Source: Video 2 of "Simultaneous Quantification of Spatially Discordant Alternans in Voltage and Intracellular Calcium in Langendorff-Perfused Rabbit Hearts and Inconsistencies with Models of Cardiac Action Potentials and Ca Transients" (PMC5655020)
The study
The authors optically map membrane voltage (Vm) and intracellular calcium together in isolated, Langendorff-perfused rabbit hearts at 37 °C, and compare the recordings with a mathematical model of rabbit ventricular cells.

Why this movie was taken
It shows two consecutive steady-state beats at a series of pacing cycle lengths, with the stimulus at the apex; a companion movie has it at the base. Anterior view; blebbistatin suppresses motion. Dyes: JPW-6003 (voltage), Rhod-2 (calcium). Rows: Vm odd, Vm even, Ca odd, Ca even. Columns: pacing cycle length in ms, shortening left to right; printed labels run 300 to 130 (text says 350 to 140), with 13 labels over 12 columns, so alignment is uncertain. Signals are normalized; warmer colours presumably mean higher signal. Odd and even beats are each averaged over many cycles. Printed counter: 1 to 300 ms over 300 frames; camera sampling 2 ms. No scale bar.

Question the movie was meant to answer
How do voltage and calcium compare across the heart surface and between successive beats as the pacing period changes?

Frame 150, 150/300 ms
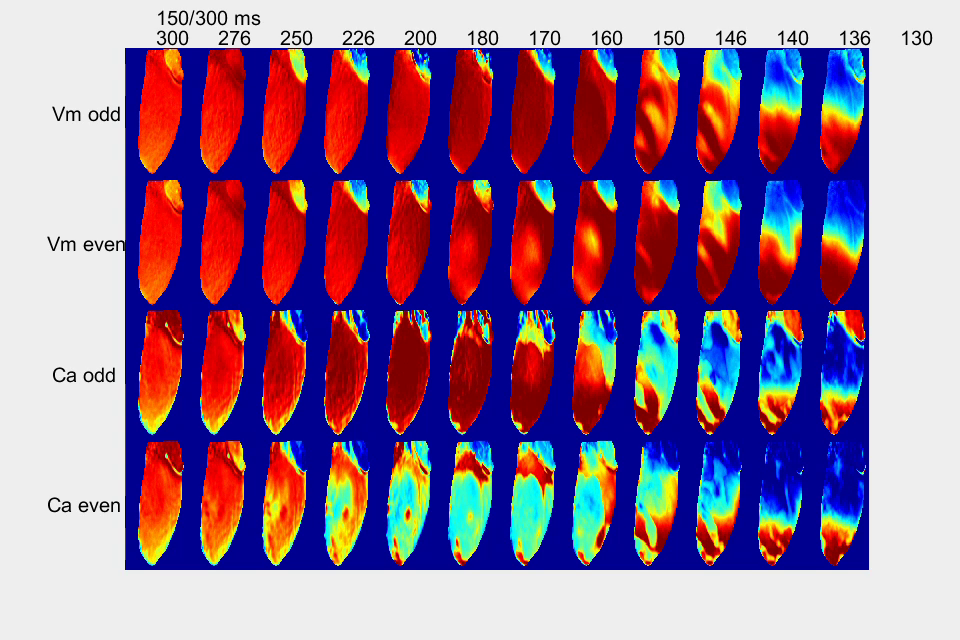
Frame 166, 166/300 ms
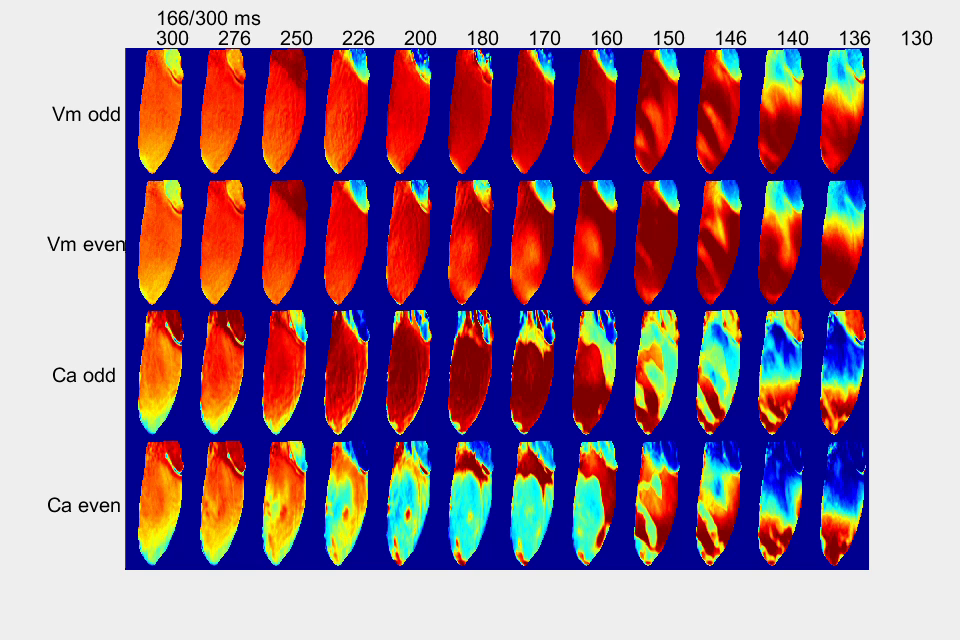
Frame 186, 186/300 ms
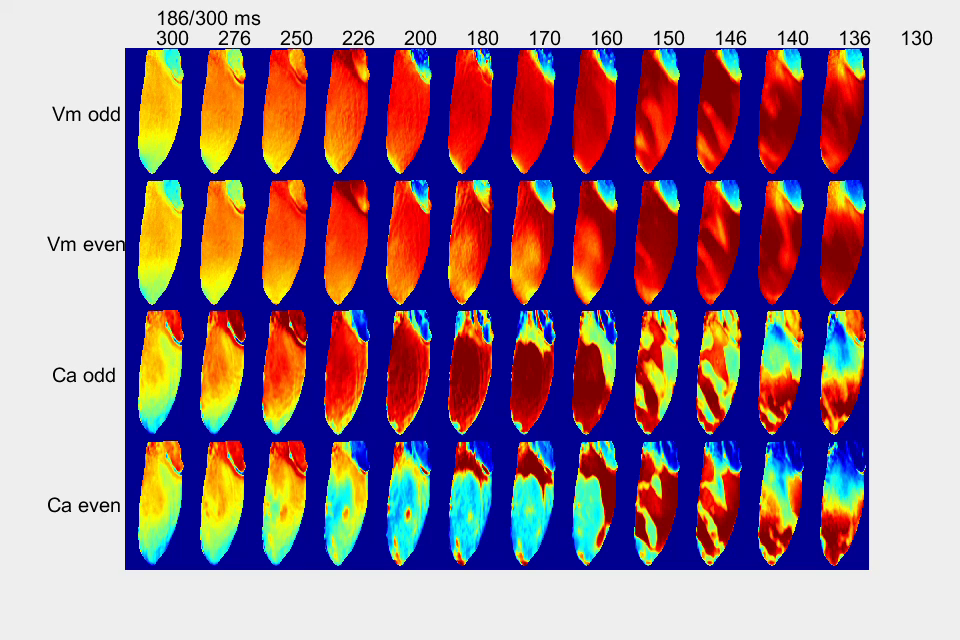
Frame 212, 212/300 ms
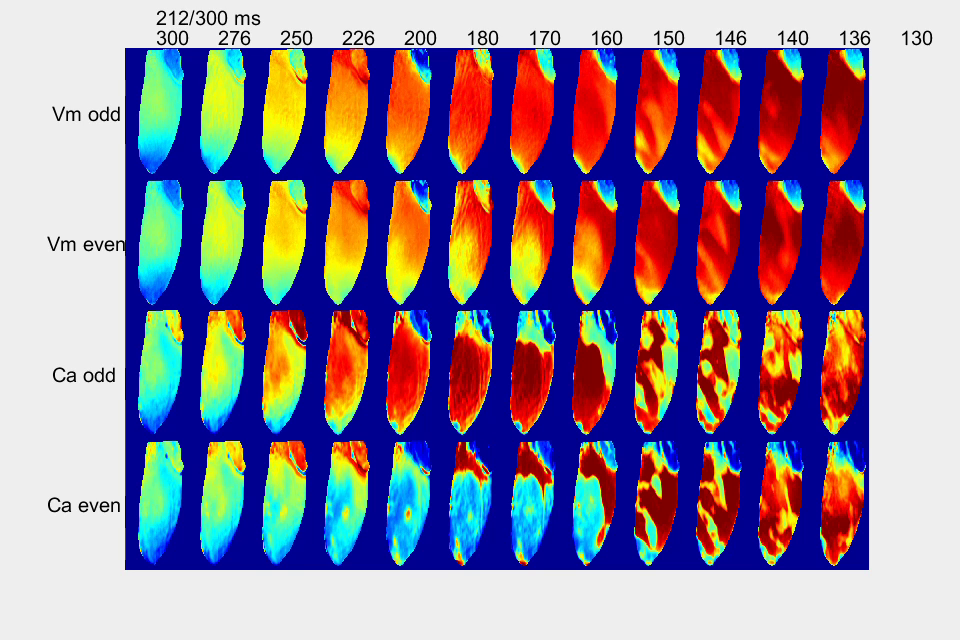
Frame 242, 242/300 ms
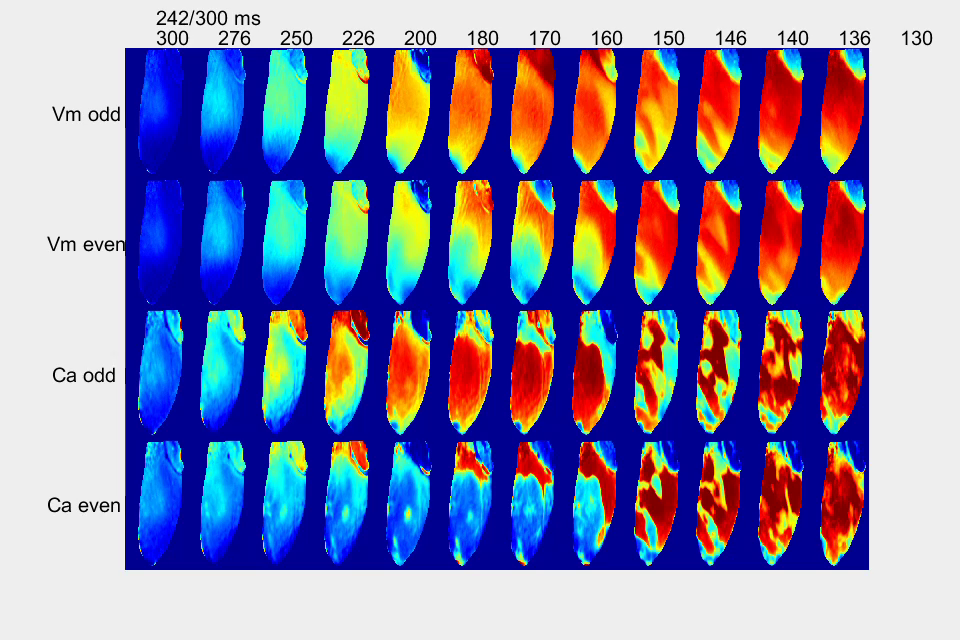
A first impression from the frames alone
Calcium alternans weakens at the very fastest pacing. Seen: odd and even calcium maps are strongly opposite in the ninth and tenth columns but look more alike in the twelfth, where both beats fill most of the ventricle. Alternans therefore seems to rise and then fall as the cycle shortens. Inference: either alternans itself is reversing, because the transient has become uniformly small and tonic, or the rhythm has become more complex (drifting phase, period 4, mixed domains within a pixel) and the odd/even average hides it. These options have opposite meanings for arrhythmia risk. Normalization hides absolute amplitude.

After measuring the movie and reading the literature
Calcium alternation fades at the fastest apex pacing
In one recording of a rabbit heart paced from its tip at ever shorter intervals, the averaged strong-weak alternation of calcium peaked near 170 ms and had lost about 90% of that peak, on a relative measure, at the shortest interval (136 ms), but averaging over many beats means the movie cannot say whether single beats really stopped alternating.

The cause cannot be decided from this movie: it holds averaged, normalized pairs of beats, so single-beat rhythm, quarter-rate power and true transient size are untested.

What is seen is a rise and fall. Alternans is a strong-weak alternation of successive heartbeats. On a scale-free index (half-rate over full-rate component per pixel), ventricular calcium alternation rises from 0.03 at 300 ms to 1.64 at 170 ms, then drops to 0.74 at 146, 0.34 at 140 and 0.17 at 136 ms. From 146 to 136 ms it falls in 2230 of 2452 pixels and 25 of 25 tissue blocks. Voltage falls too (23 of 25 blocks), although its last step alone is weak (17 of 25). This is 1 of 1 apex recording. In the base-paced movie, which ends at 140 ms, the index is still 0.75, so 0 of 1 shows the collapse.

Between 160 and 146 ms the alternating region breaks into narrow bands of opposite phase, which puts more tissue near nodal lines where odd and even beats match. That explains a large part but not all of the early fall, since tissue 2.4-4 mm from a node also drops from 1.60 to 1.04. At the same distance it then falls to 0.66 and 0.21, under three assumed length scales in the same order. Crowding and 1 mm of optical blur do not account for that.

What remains is inference. Either local alternation truly shrinks at the shortest cycles (42%), or stacking about 70 pairs of beats over a drifting pattern cancels it (37%). Global mislabelling of beats is excluded, because the basal corner, probably atrial appendage, alternates strongly in the same column (3.25). Against true shrinkage, the calcium pattern rearranges completely from 140 to 136 ms (r = 0.05) and base pacing at 140 ms hardly weakens. The "uniformly small, tonic" transient has no support either way.

The source paper prints the effect without discussing it: calcium-duration limits for apex pacing narrow from 132/25 ms at 170 to 83/65 ms at 136 ms in Figure 3D. The text says alternans grows smoothly as the cycle shortens, and the bifurcation plot stops near 146 ms. Alternans that opens and closes with rate is known as "eye-type" in human recordings (PMC4719495) and, for calcium, in simulation (PMC6156530). What is left as new is a direct calcium view in one rabbit recording, useful mainly as a caution that monotonic growth does not extend to the fastest apex data. Unaveraged traces at 140 and 136 ms would decide it.

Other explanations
A. Averaging hides it: drifting nodes, regional parity flips or a non-steady state cancel real alternans (about 37%). For: patterns rearrange over the last two steps; at least 150 cycles are stacked. Against: the corner keeps parity, which excludes whole-recording mislabelling but not regional slips.
B. Optical or transmural mixing of narrow domains (about 14%). For: narrow domains; blurring the 146 ms movie by 3-4 mm brings its median to 0.23-0.15. Against: 1 mm blur lowers it only from 0.73 to 0.55, and 4 mm blur leaves a 90th percentile of 0.74 where 136 ms has 0.44; loss persists at matched node distance. Transmural mixing is untested.
C. Period-4 or more complex rhythm (about 5%). Untestable here; 4:4 was seen in 1.3% of cases in dog tissue (PMC3630331).
D. Colour saturation or normalization alone (about 2%). Scale-free measures and the authors' duration maps show the same fall.

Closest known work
PMC5655020 (opened): the source; Figure 3C,D plots the shrinkage without discussing it.
PMC4719495 (passages opened), nearest: human epicardial electrograms and models, "Eye-type" alternans that disappears at faster pacing. Same rise and fall with rate; differs in species and in measuring electrical ARI/APD in vivo, with calcium only in models.
PMC6156530 (passages opened): simulation where the eye closes in APD and calcium-transient amplitude, tied to full junctional SR depletion. No tissue.
PMC5071909 (passages opened): calcium model; reduced SERCA activity tends to suppress alternans at fast pacing. Candidate mechanism only.
PMC3630331 (passages opened): dog right ventricle, some shared authors; return from discordant to concordant alternans and 4:4, 8:8 rhythms. Voltage only; bears on the rivals.
PMC8144333 and PMC6933003: keyword look-ups with no match, not read in full.
What is left as new: a direct calcium view of the rise and fall in whole rabbit ventricle, in one recording, already plotted by the authors.

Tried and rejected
Maximum odd-even frame difference: stays at 0.5 in column 12 because of the end-of-row fade, so replaced by F1/F2 with the tail repaired. Upstroke smear as a slip detector: not discriminating. Nodal crowding as the whole cause: fails at 140-136 ms and only partly explains 160-146. Whole-recording parity slip: rejected by the corner region. My earlier statements that 160-146 ms is mainly crowding, and that these are the last steps before loss of capture, were too strong: index at 2.4-4 mm also falls there, and a 13th label (130) is printed. Period-4 power and true transient size: cannot be tested.

